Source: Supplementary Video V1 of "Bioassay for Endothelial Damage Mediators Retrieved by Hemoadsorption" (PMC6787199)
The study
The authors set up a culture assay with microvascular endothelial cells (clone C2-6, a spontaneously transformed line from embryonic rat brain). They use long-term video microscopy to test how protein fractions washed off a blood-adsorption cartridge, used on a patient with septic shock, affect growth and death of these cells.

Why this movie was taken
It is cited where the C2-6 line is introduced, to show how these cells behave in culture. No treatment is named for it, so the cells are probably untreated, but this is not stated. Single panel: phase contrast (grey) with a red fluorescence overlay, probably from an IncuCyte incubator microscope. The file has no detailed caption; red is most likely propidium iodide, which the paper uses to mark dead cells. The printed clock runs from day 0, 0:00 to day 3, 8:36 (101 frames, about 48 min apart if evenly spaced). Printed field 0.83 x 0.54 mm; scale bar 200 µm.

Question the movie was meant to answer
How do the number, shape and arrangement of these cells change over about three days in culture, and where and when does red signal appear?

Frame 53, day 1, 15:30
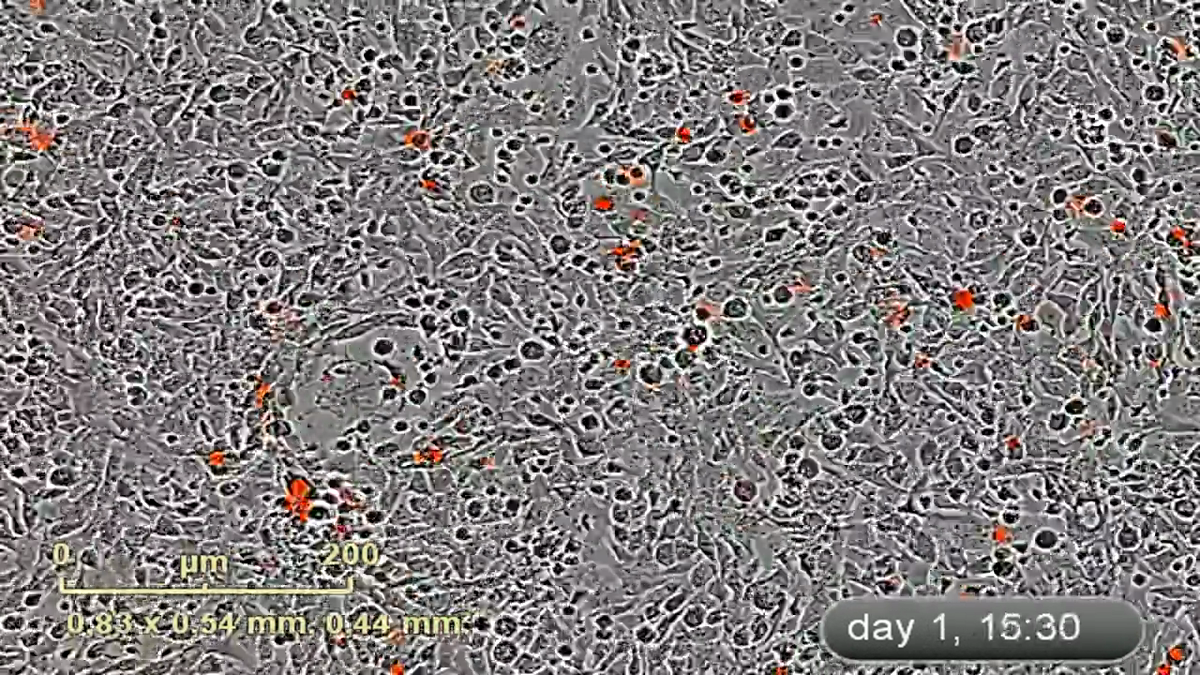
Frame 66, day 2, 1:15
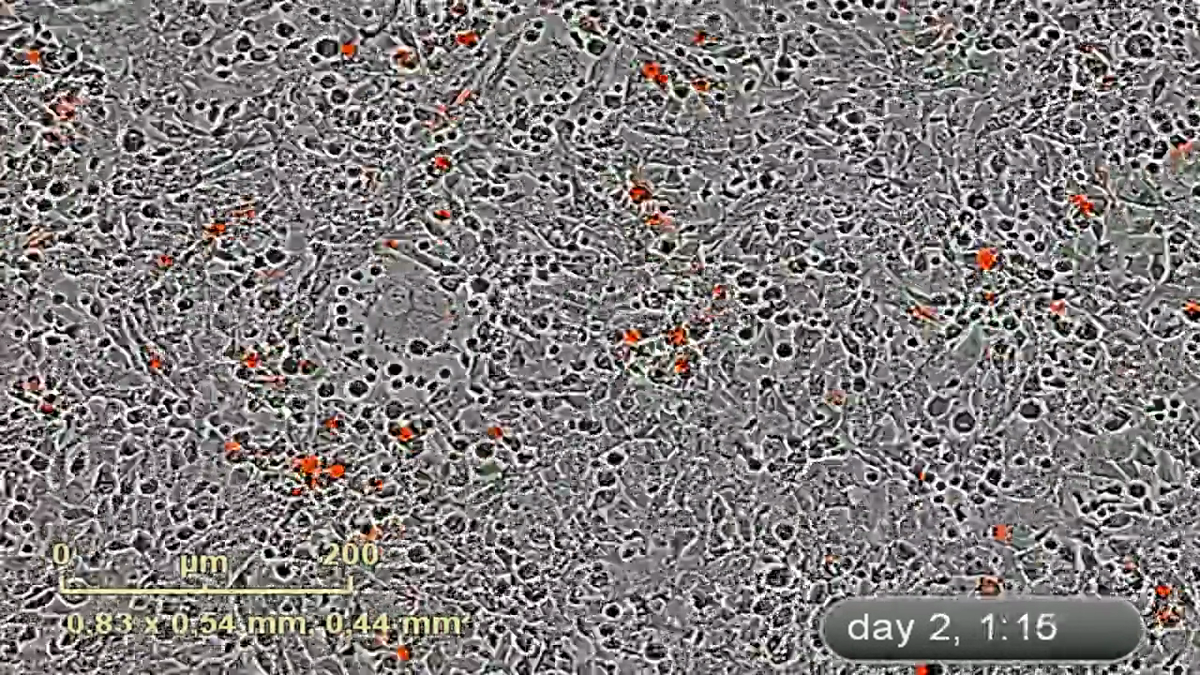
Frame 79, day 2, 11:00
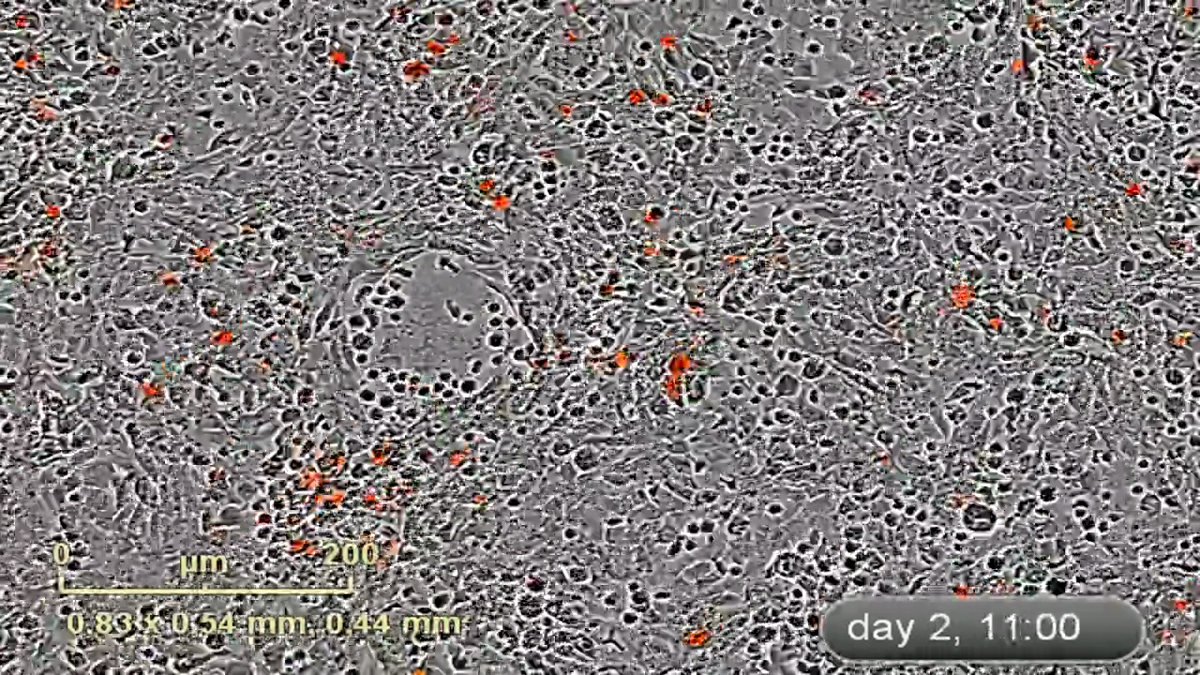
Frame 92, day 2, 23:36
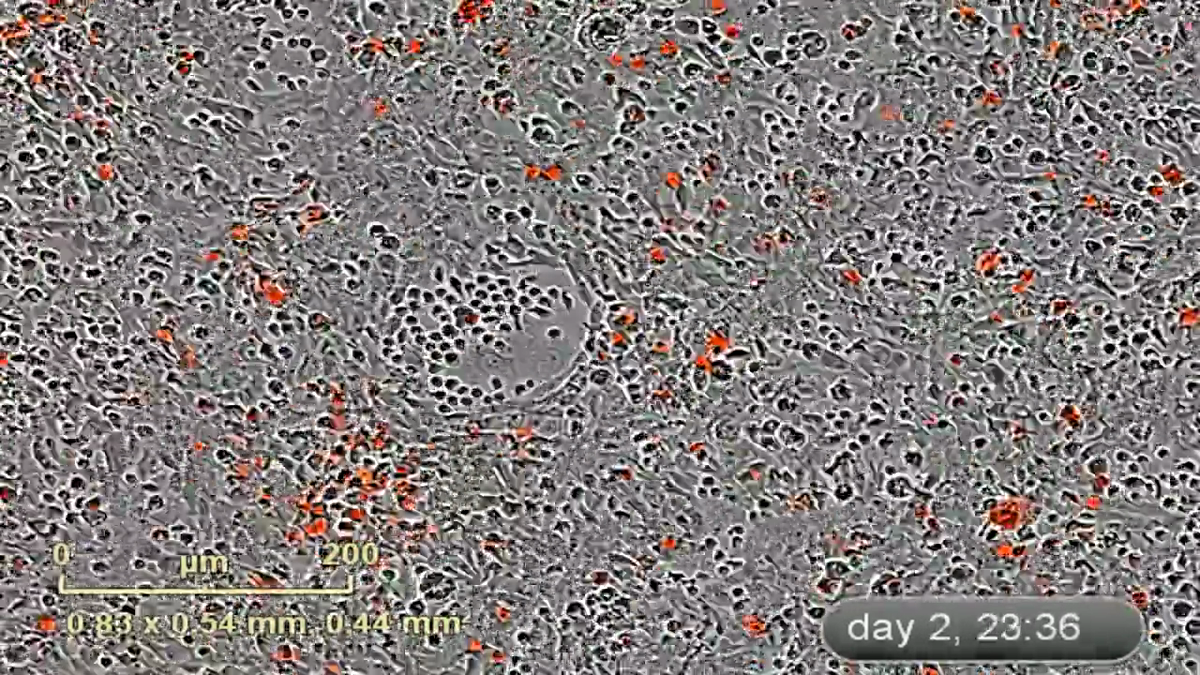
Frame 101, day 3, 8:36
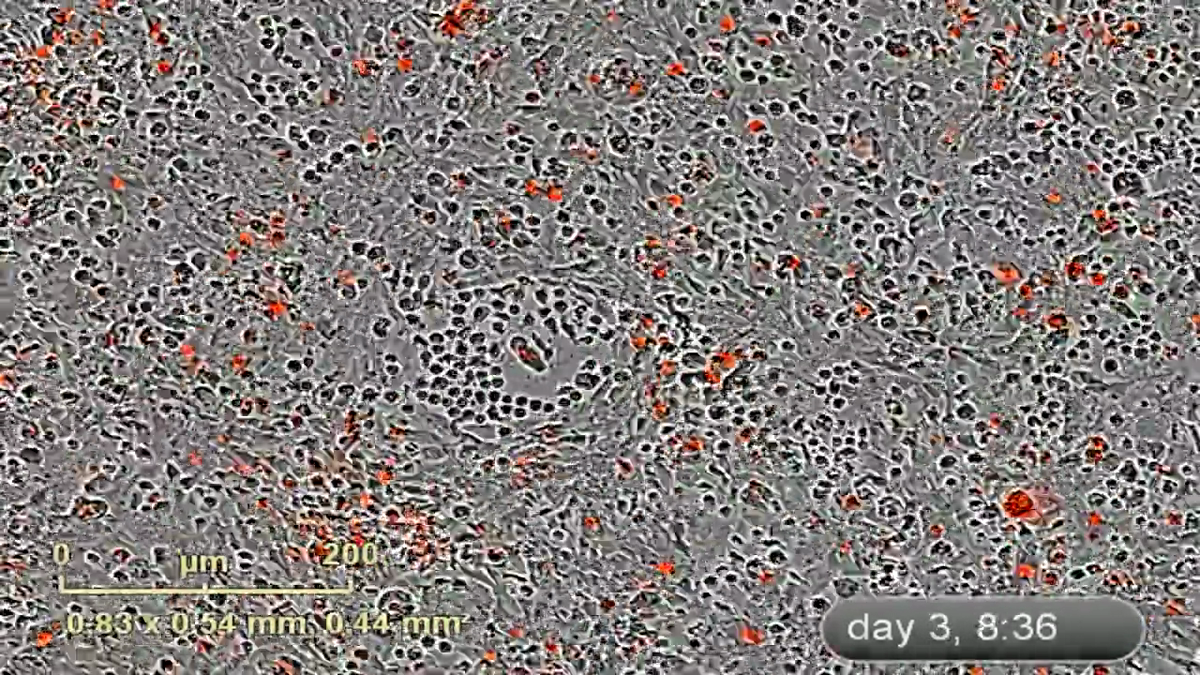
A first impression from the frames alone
Compact cells form an evenly spaced, lattice-like nest confined within one sharp circular border. Seen: from frame 83, dark compact bodies of similar size fill the pale zone. By frames 95-98 they stand in a regular, nearly hexagonal pattern with thin gaps between them. They are almost all unlabelled and stop sharply at the rim of slender cells. Debris or shed dead cells would be expected to clump irregularly and take up dye. Established: regular spacing can come from mutual repulsion or soft packing, and small cells lodged on or beneath a flat stromal cell can form 'cobblestone' areas. Inference: the giant cell may act as a permissive niche for a distinct, weakly spread subpopulation, or for one clone dividing in place. This would be unusual in a line described as a clonal endothelial line.

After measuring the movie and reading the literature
Small cells crowd onto one giant cell's territory
In a brain blood-vessel cell culture, small dark cells that look like those present from the start pack into the round patch held by one giant flat cell, nearly touching and only slightly more orderly than crowded discs would be.

Limits first. This is one nest in one movie. Depth, identity and division cannot be tested in it. The one attempted test of movement, frame-to-frame template correlation, was uninformative: outside patches and the giant cell's centre scored as low as the nest.

Biology. The movie opens with spread, textured cells and many small, dark, poorly spread ones, round or teardrop-shaped: 349 segmented at frame 3, 38 of them red. A giant flat cell with a granular centre settles left of centre and remains as the spread cells close into a layer; slender cells come to ring it. Compact cells stand over its margin from about frames 57-59 and form rows inside the rim by 70-75. Detections go from 31 (frames 66 and 72) to 40 (83), 62 (89), 63 (95) and 73 (98), then 59 (101). The nest is real, but starts earlier than reported and is a crescent round a clear patch.

Order. Neighbours are 7.7-8.5 µm apart, nearly touching, and much more even than point-random placement. Over 12 late frames bond order is 0.37-0.60, against 0.37-0.42 for matched hard discs. It is above the hard-disc mean in 11 of 12 and above its 95th percentile in 6 of 12, so there is a weak excess of order. It is no lasting lattice: lattices with 5-10% jitter score 0.92-0.74, and only frame 95 exceeds the highest of 109 outside windows.

Alive? 1 of 239 segmented nest views is red, although one visible red body in the nest is mostly missed. Shapes change between frames by eye. Living cells are likely, not proved.

Meaning. The economical account is that compact cells, matching the early ones in look and core size (5.2-5.7 against 5.4 µm), collect over the one broad territory free of spread cells and are crowded to contact. That they are the same population, and that the giant cell attracts or supports them, is inference. Five smaller clusters picked by eye elsewhere argue against a unique site, yet none is so sharply bounded. Budding from the giant cell is unlikely, because small cells came first.

Paper and literature. The source cites the video for a cobble-stone layer and vessel-like structures. No nest appears in the passages read, Figures 1-5 or Supplementary Figure S4. The nearest opened paper describes cobblestone foci of small phase-dark cells beneath stromal cells. What is left as new is the setting: a single giant cell's territory in a nominally clonal endothelial line.

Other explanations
1. Permissive niche with a distinct lineage (microglia-like or blood-like), as in a cobblestone area: 14%. For: a giant partner, embryonic brain origin, 40 to 73 bodies over frames 83-98, slight excess order, the only sharply bounded nest. Against: 349 similar cells across the field at frame 3, no markers.
2. One clone dividing in place: 7%. For: the count rises; large round bodies and adjacent pairs at 69-76. Against: cells occupy several rim sites by 66-72. Untracked.
3. Engulfment: cells inside the giant cell: 4%. For: a red body inside its granular centre at frames 9-26. Against: none of the nest cells is seen entering. Z-stacks needed.
4. Fluid blister or vessel-like lumen with floating cells: 4%. For: round rim of slender cells; authors' 'vessel-like structures'. Against: the giant cell holds the site for about two days; tailed shapes.
5. Budding of daughters from the giant cell: 3%. Against: compact cells precede the nest and first line the rim.
6. Dead or inert bodies: 3%. Against: 1 of 239 views red, changing shapes (by eye). Dye exclusion alone does not prove life, and movement was not measurable.
7. Image artefact: sharpening helps the lattice look; the bodies themselves are real.

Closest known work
Nearest: PMC3982953 (opened). Mantle cell lymphoma cells form foci of at least 10 small, round, phase-dark cells beneath a mesenchymal stromal layer, as haematopoietic stem cells do. Same: small dark cells packed against flat cells. Differs: two defined cell types, 5 weeks, location beneath the layer reported. Left as new: one nest, bounded by one giant cell's territory, within about three days, in a nominally clonal endothelial line; nothing about mechanism.
PMC5177773 (opened): paclitaxel-induced giant cancer cells bud small daughters that surround them. Differs: drug-treated tumour cells; here small cells come first.
PMC8396240 (opened): neonatal rat microglia, round or bipolar, proliferate about tenfold more with astrocytes. Differs: defined lineage, no nest geometry.
PMC1142332 (abstract only): a glioma line with small round, fusiform and dendritic cells. Differs: no giant-cell nest.
PMC6695441 (abstract only): normal cell lines engulf other cells; bears on the engulfment rival.

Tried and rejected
Two earlier detectors missed up to half of the nest bodies. Random sequential placement was an unsuitable null; equilibrated hard discs in all 12 frames replaced it, after being run in only 5. My earlier claim that only frame 95 exceeds the controls was wrong for the hard-disc control (6 of 12 exceed its 95th percentile) and is corrected. Template correlation was rejected because outside patches and the giant cell's centre score as low as the nest. Whole-frame registration locked onto overlays. Cell tracking and division counts were not attempted, because jitter and 45-60 min steps make links ambiguous.

